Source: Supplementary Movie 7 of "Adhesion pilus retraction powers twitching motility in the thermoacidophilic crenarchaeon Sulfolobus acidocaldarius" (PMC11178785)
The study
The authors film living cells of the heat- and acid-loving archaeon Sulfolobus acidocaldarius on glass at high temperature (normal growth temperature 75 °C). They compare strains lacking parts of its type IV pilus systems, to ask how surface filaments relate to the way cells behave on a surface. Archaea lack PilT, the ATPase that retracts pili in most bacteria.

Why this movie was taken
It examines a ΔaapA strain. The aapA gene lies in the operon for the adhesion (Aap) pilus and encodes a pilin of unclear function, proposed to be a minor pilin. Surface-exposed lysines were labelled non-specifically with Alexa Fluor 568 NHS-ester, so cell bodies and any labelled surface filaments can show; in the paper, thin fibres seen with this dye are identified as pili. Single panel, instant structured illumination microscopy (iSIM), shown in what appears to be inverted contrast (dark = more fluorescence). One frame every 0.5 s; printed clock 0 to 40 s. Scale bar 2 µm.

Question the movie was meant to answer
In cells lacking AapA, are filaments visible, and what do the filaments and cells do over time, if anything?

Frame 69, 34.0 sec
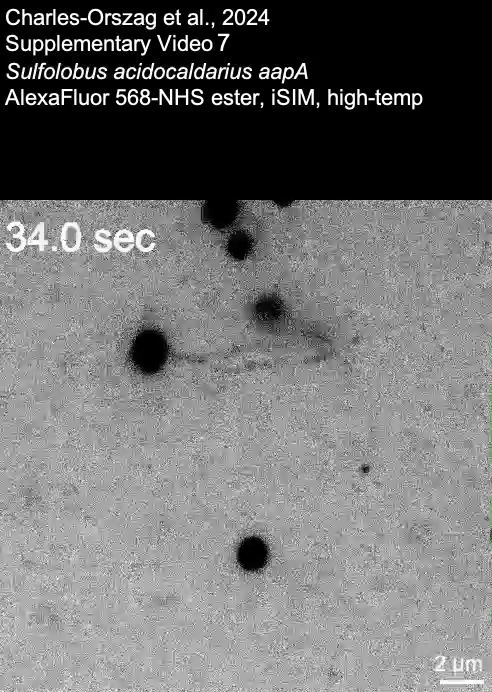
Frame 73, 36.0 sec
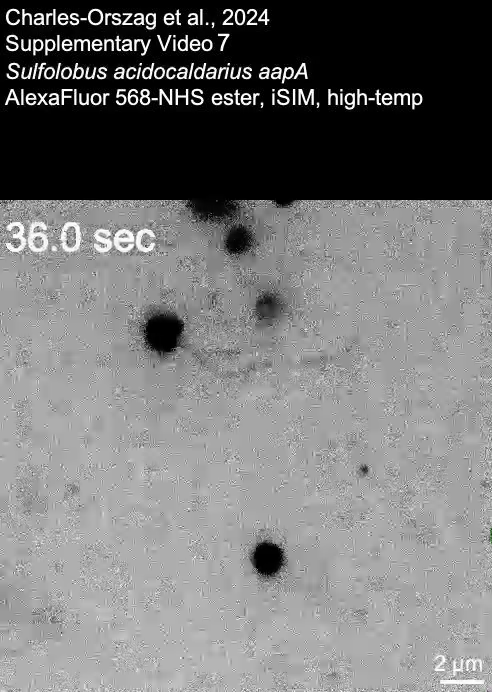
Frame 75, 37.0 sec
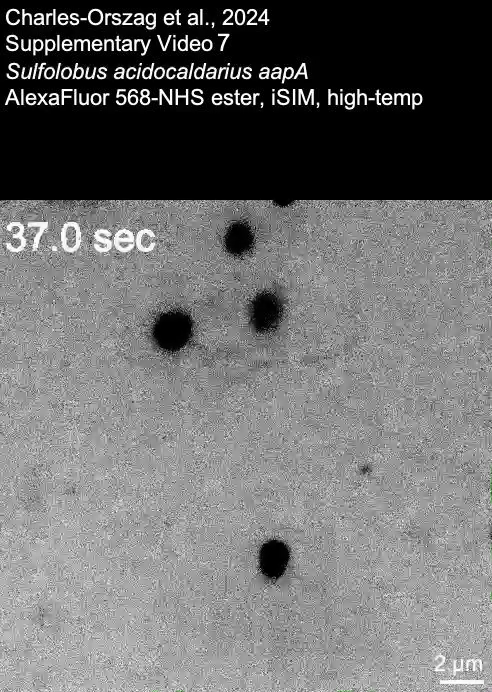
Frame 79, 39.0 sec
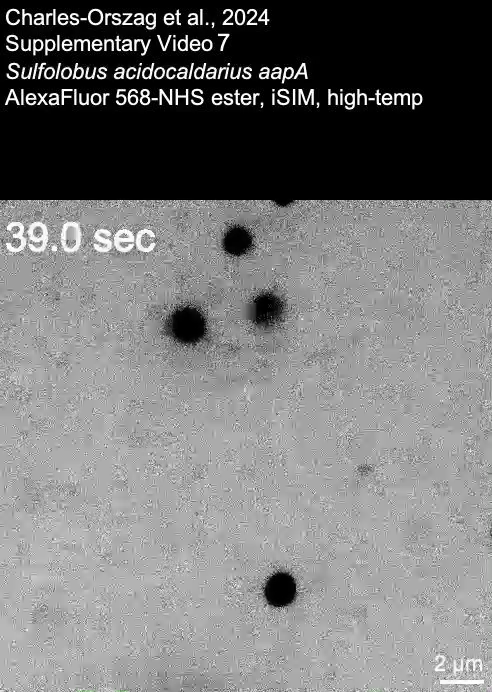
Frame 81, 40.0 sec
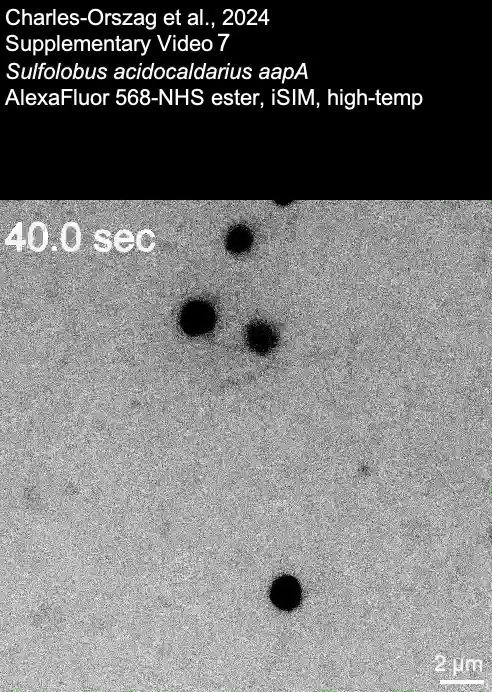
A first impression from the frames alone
A sudden sideways jump followed by a new straight heading at unchanged speed: possible handover between two pili. Seen: between 37.0 and 37.5 s the travelling cell jumps about 0.7 µm off the filament's line with almost no forward gain. It does not return. From 37.5 to 40 s it runs on a course turned by roughly 40° from before, at about 0.4 µm/s, close to its earlier pace. The notes describe a sideways shift with continued forward motion, but the change of heading looks sustained. Known: in twitching bacteria, release of one taut pilus while others pull gives a fast slingshot step and a new direction. Inference: one hold let go and a second, unseen pilus took over, which requires at least two load-bearing fibres in a ΔaapA cell.

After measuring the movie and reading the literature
Archaeal cell sidesteps, then drifts off its line
One crawling archaeal cell, being drawn along a thin fibre, stepped about 0.7 µm sideways and moved on a slanted course for the last 2.5 seconds of the film, but it kept its forward motion, had made similar swerves before, and no second fibre can be seen pulling it.

The test that would settle a handover, seeing a second fibre under load or a longer track, cannot be made from this movie, and several measurements speak against the claim. This is one event in one ΔaapA cell.

What is seen: the cell is drawn close to a thin fibre's line at about 0.35 µm/s for more than 15 s. Between 37.0 and 37.5 s it shifts 0.71 µm sideways, then follows a 54° course, about 40° off the fibre, at 0.39 µm/s to the end. The fixed dot does not move and 0 of 2 other tracked cells share the step, so it is not a stage or splice artefact.

One part of the description fails. The cell did not stall: on the fibre axis it gained 0.149 µm in the jump frame, against a usual 0.172±0.051, and went on at 0.297 µm/s against 0.346. The event is a sideways step and drift added to an almost unbroken forward pull.

It is also not unique. Three of 56 lateral steps reach 0.7 µm, and the two earlier swerves both came back. Seven of 46 earlier six-frame windows had headings of 42-66°. What sets the last one apart is its size against the quiet period before it (about 4 SD) and five frames without return, after which the film ends. Approach to the visible fibre end slows below all 28 earlier windows, but those overlap and the effect depends on the axis chosen.

I therefore rank a swing on one surviving pilus at 45%, some further hold at 40% (strict handover 20%), and a fluid push at 10%. The cause is untested. No fibre is found around the cell in frames 76-81, but the old one is lost too while contrast falls. A different cell in this movie has at least two strands, so several fibres in ΔaapA are possible, which is not evidence that this cell used two.

The paper already states that cells held by several pili move to the middle of the remaining ones, and Fig. 2a sketches a jump in ΔupsEΔarlJ. Movie 2 has a comparable turn, 1 of 4 movies opened. Kinked tracks also occur in Movie 6 strains said to make no pili. Supplementary Fig. 2c seems to show this cell before and after the step without remark. Two bacterial pili can explain such jumps in a model. What remains new is small: a single, cut-short case of a known kind.

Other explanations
1. A further hold: a side tether is released, or a second pilus pulls, about 40%; the strict handover of the first reader (old pilus lets go, unseen one takes over) is a sub-case, about 20%. For: the 4-SD step, the slower approach, five frames without return, and a different cell in this movie with at least two strands at once (1 other cell, frames 67-75). Against: no fibre at any angle in frames 76-81 (best z 2.3), with the same detector finding the real fibre in frames 26-57 (z 3.7-9.0); but the old fibre is lost too and contrast is falling, so this is a weak null. Nothing shows the old pull stopped.
2. Fluid push or partial detachment, about 10%. For: strong convection reported, shared wobble axis, kinks in strains without pili. Against: 0 of 2 other tracked cells step with it; step correlations weak (y -0.23 over 45 steps for cell pair 0-1; +0.43 over 15 steps for pair 1-2).
3. Stage jump, splice, tracking error or other, about 5%. Against: fixed dot still, step visible by eye.

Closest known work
Nearest: PMC11178785 (source, opened): multi-pilus repositioning and a jump after full retraction in ΔupsEΔarlJ. Same kind of movement; there the fibres are visible and the strain has AapA. What is left as new is one cut-short sidestep in one ΔaapA cell, cause untested.
PMC5385500 (opened, passages): P. aeruginosa model in which two bound pili suffice for slingshot jumps when one is released under high tension; a low-tension release gives no jump. Same proposed cause; rod-shaped bacterium, fast mode about ten times the slow one.
PMC4263163 (opened, passages): P. aeruginosa slingshots, cited as 20 times pulling speed. Here the step averaged over 0.5 s is about 1.4 µm/s, about 4 times cruising speed, a lower bound set by the frame rate.
PMC8383144 (not opened, search result only): earlier high-temperature imaging of S. acidocaldarius motility.

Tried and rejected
Single-anchor fit to frames 42-81: the best anchor runs to the far edge of the grid, so it does not decide. Search for a fibre at all angles: none after frame 76, old fibre lost too. Cell-masked averages for a static fibre along the 54° course: none seen. Apparent fibre rotation to 27-36° in frames 67-75: rejected, bearing and distance fit a fixed surface spot at (310, 588). The 1.03 µm step at Movie 2 frame 38: probably a linking error, track lost at the next frame. First script failed on an import.
Tests the claim needs that could not be run: a longer record, a faster one, and brighter pili. Step and turn statistics by strain were not run; Movie 6 was judged by eye.

